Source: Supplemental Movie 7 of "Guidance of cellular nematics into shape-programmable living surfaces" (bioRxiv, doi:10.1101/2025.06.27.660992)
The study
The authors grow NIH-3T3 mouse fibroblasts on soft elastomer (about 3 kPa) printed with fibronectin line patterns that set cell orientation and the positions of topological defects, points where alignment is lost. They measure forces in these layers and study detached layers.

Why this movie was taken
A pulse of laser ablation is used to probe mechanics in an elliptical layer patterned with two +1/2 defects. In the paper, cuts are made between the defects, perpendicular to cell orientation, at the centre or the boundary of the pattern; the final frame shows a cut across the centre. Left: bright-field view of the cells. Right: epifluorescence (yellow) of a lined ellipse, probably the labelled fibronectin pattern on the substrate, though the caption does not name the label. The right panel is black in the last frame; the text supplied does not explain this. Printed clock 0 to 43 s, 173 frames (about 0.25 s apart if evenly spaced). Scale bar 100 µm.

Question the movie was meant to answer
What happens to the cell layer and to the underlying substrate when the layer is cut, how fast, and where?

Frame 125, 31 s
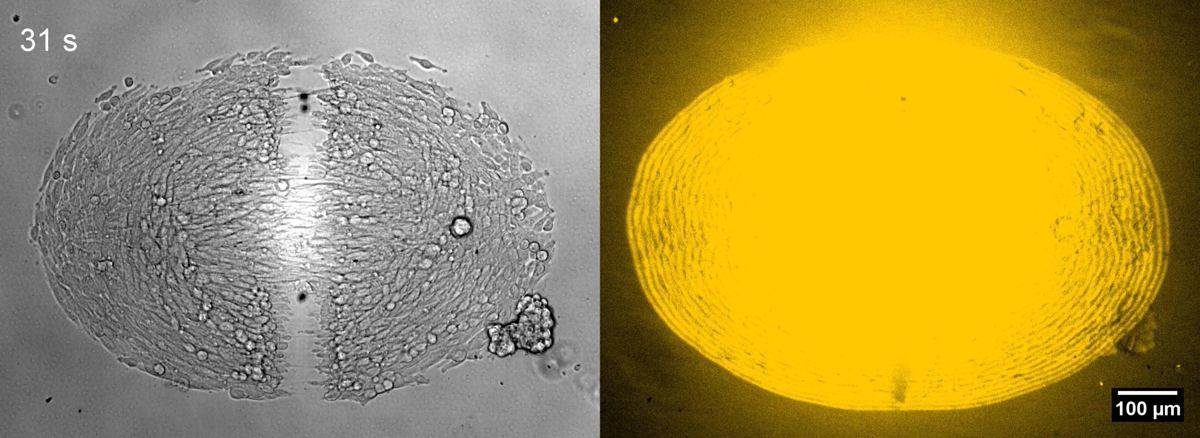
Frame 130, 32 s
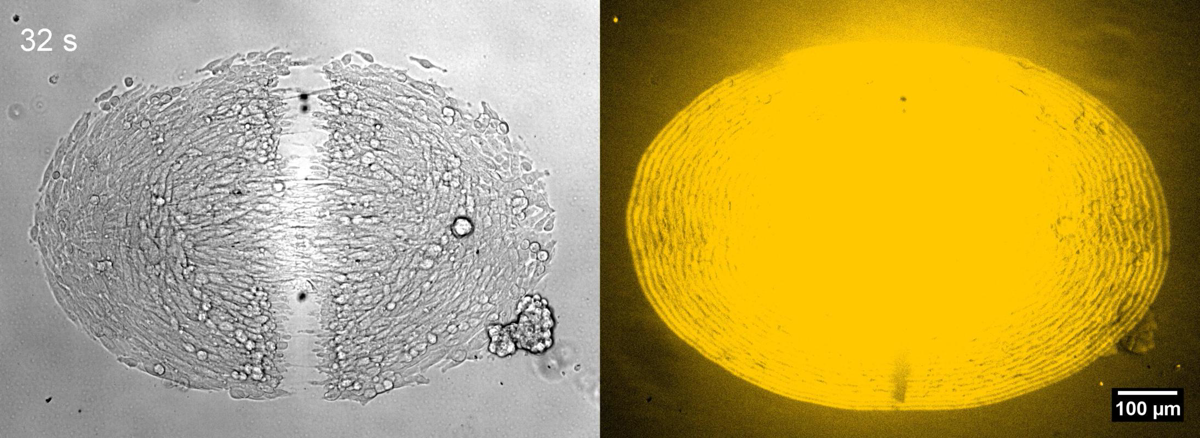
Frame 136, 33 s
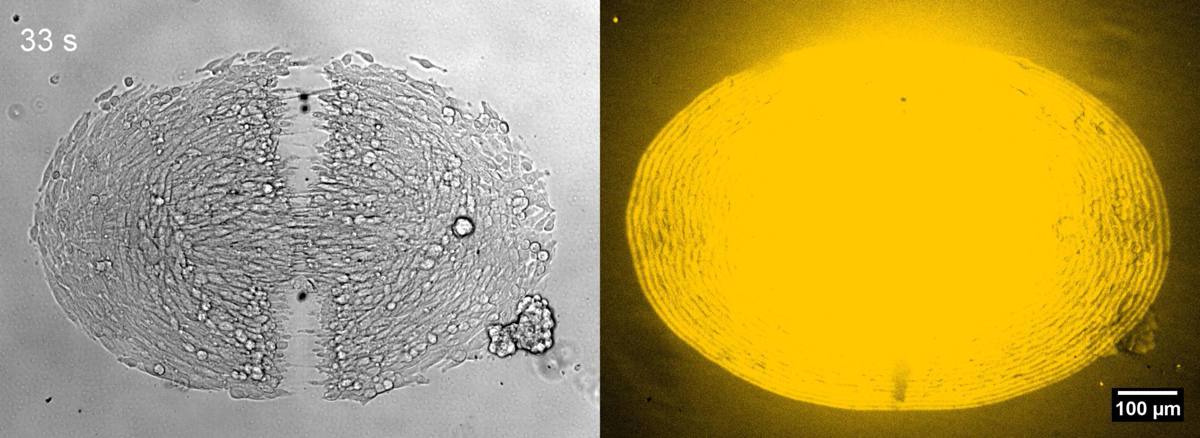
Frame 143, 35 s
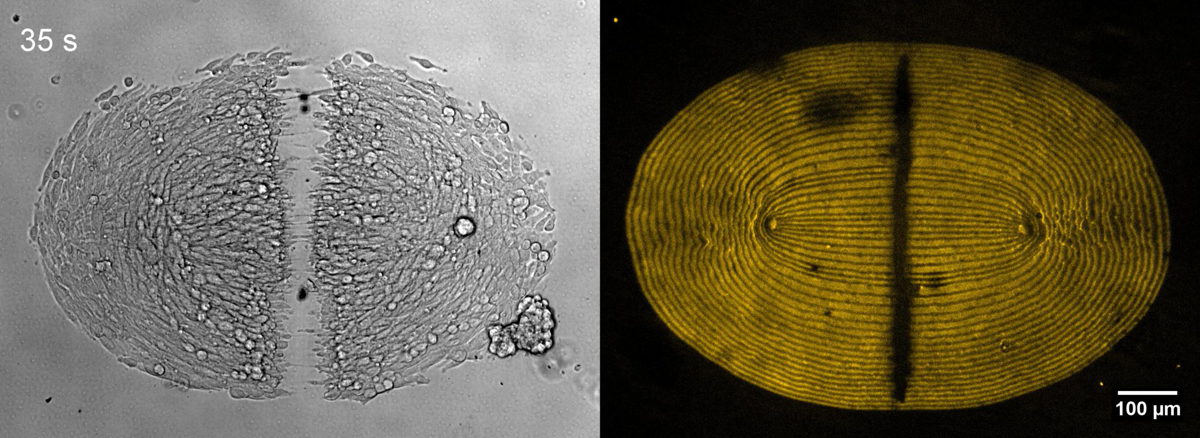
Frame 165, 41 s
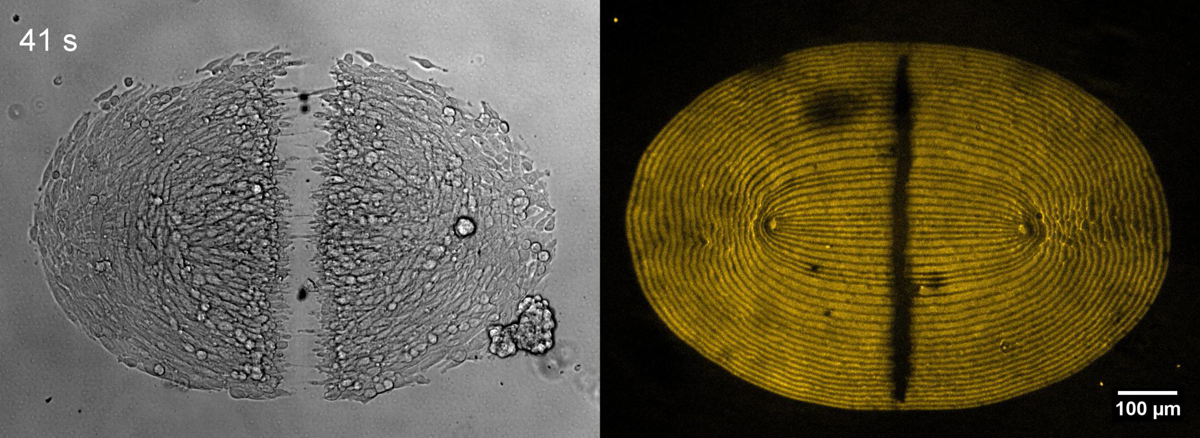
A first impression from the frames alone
Surface displacement looks like a near-rigid parting with a jump at the cut, not a smooth expansion of compressed elastomer. Seen: by 42 s the surface has moved about 10-12 µm at the track edges, about 13 µm at the cores roughly 200 µm away, about 11 µm beyond them and 4-5 µm at the outer ends. Most of the parting therefore sits in the narrow track, with little stretch between track and cores. Established: if only the cells were cut over a continuous compressed substrate, displacement should pass smoothly through zero at the cut line and grow with distance. Contractile cell islands pull inward at their free edges. Inference: the surface was slit or very strongly stretched, and each half became a new contractile island pulling its lip away from the cut. The recoil would then be partly new edge traction rather than only relaxation of stored compression. This revises my earlier summary.

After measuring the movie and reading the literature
Cut cell sheet parts its soft substrate near-rigidly
In one fibroblast sheet cut by laser at three places, the soft substrate beside each cut jumped outwards, and at the central cut it moved about as far as the substrate under the defect cores 200 µm away; whether the band under the cut was torn or only strongly stretched was not tested.

What could not be tested comes first. Nothing here images depth, spares the elastomer or removes contractility, so the cause is inferred. All counts come from one layer.

The layer pulls the soft elastomer inwards between two defects. If a cut only let that squeeze relax at the cores, the substrate beside the cut should barely move. Instead it jumped outwards at 3 of 3 cuts. Beside the central cut, 34 of 56 texture blocks moved 4-9 px outwards, against 0 of 56 with no cut and 0 of 56 in a simulated smooth expansion; a simulated plateau gave 56 of 56. The outer cuts gave 50 and 40 of 56. Against this, 17 of 56 central blocks matched no motion, most likely a stationary camera pattern, though that is an inference.

Motion is about 7-12 µm beside the central cut and 10 µm at the cores, then falls to 1.4 µm at the ellipse ends. Nearly all the parting arises within about 34 µm of the cut. The first reader was right about the plateau between lip and core, and too high at and beyond the cores.

A continuous elastic layer with cell tension lost both at the new edge and towards the cores fits to 0.84 µm; either alone fits badly. So an unbroken surface can give this jump, and the first reader's inference of a slit does not follow. New edge traction is plausible: after the second pulse lips creep more than cores. But after the first pulse cores creep while lips stay still, and the size of the edge force is poorly determined, from 14 to 165 mN/m depending on near-lip points. Total tension in the fit exceeds the paper's 35 mN/m scale, which keeps a weakened surface possible. Bright-field shows no crack edges and a few lines still bridging the gap; bleaching and tearing look alike in the pattern channel.

The paper says only cuts between defects relaxed the substrate beneath them. Fig. S7C shows this very sample before and after, without a displacement profile. My numbers agree that core motion comes mostly from the central cut, with small shifts from the outer cuts. The nearest paper opened, PMC4309897, reports outward forces on silicone at epithelial gap edges. What remains new is the lip-to-core plateau in one cut fibroblast layer.

The use is cautionary: core displacement after ablation may not be a pure readout of tension between defects. The same laser dose on a cell-free or blebbistatin-treated pattern, with beads in depth, would decide.

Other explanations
1. Laser slit or weakened the elastomer (about 28%; untested). For: tension in the continuous model exceeds the paper's scale; stripe pattern is lost at the strip centre after pulse 2; an inferred 8 px strip (extrapolated) now spans 20 px. Against: bright-field gap is featureless with thin lines bridging it and no visible crack edges; bleaching also erases stripes; the excess force is ill-determined.

2. Smooth expansion by core relaxation alone (about 5%). Against: the simulated ramp gives 0 of 56 moved blocks, the data 34 of 56; poor fit. For: cores creep alone just after pulse 1.

3. Tracking or bleaching artefact (about 7%). For: weak texture; 17 of 56 central blocks match the stationary pattern; a bleached track can look like a gap. Against: null 0 of 56, texture and a speck off the track move, and the track widens with the laser off.

The first reader's refutation test is not valid as stated: an unbroken elastic layer with tension lost at a free edge also crosses steeply at the cut.

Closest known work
PMC4309897 is the nearest I opened (matched passages): epithelial gaps on soft silicone, where forces on the substrate at the gap edge first point away from the gap. Same: outward pull at a free edge. Differs: non-adherent gaps closing over time, not the immediate substrate shift on cutting an aligned fibroblast layer. Left as new: the measured lip-to-core plateau and the jump at 3 of 3 cuts in one layer.
PMC5477492 (opened, matched passages): states that severing a stress fibre leaves myosin active and drives contraction over seconds; its own experiments are optogenetic, single cells.
PMC4352062 (opened): actin-bundle tension from traction; only cites laser cutting. PMC10112887 (opened): extrusion and defects; not close.
PMC4799373 and PMC13404738 (abstract openings only): gap closure in 3D fibroblast tissue and in epicardial sheets; not close.

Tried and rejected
Single-pulse block matching near the cut: biased to zero by the stationary pattern. Forced-lag tracking alone: 7 of 56 false hits in the null, so unforced counts are used for the claim. Stripe continuity in the track: weak after pulse 1, none after pulse 2, cannot separate bleaching from tearing. Speck separation in the gap: 14.4, 13.8, 14.3 px, no visible increase while the track widened, but too noisy to decide. Automatic bright-field gap width failed at the centre. Ramp-shaped tension loss fits about 1 px rms (1.7 µm) with near-lip shifts underestimated. Lip-force size as evidence for a slit: rejected as ill-determined. Movie S5: not informative. Nine searches found no such profile; open PMC only.

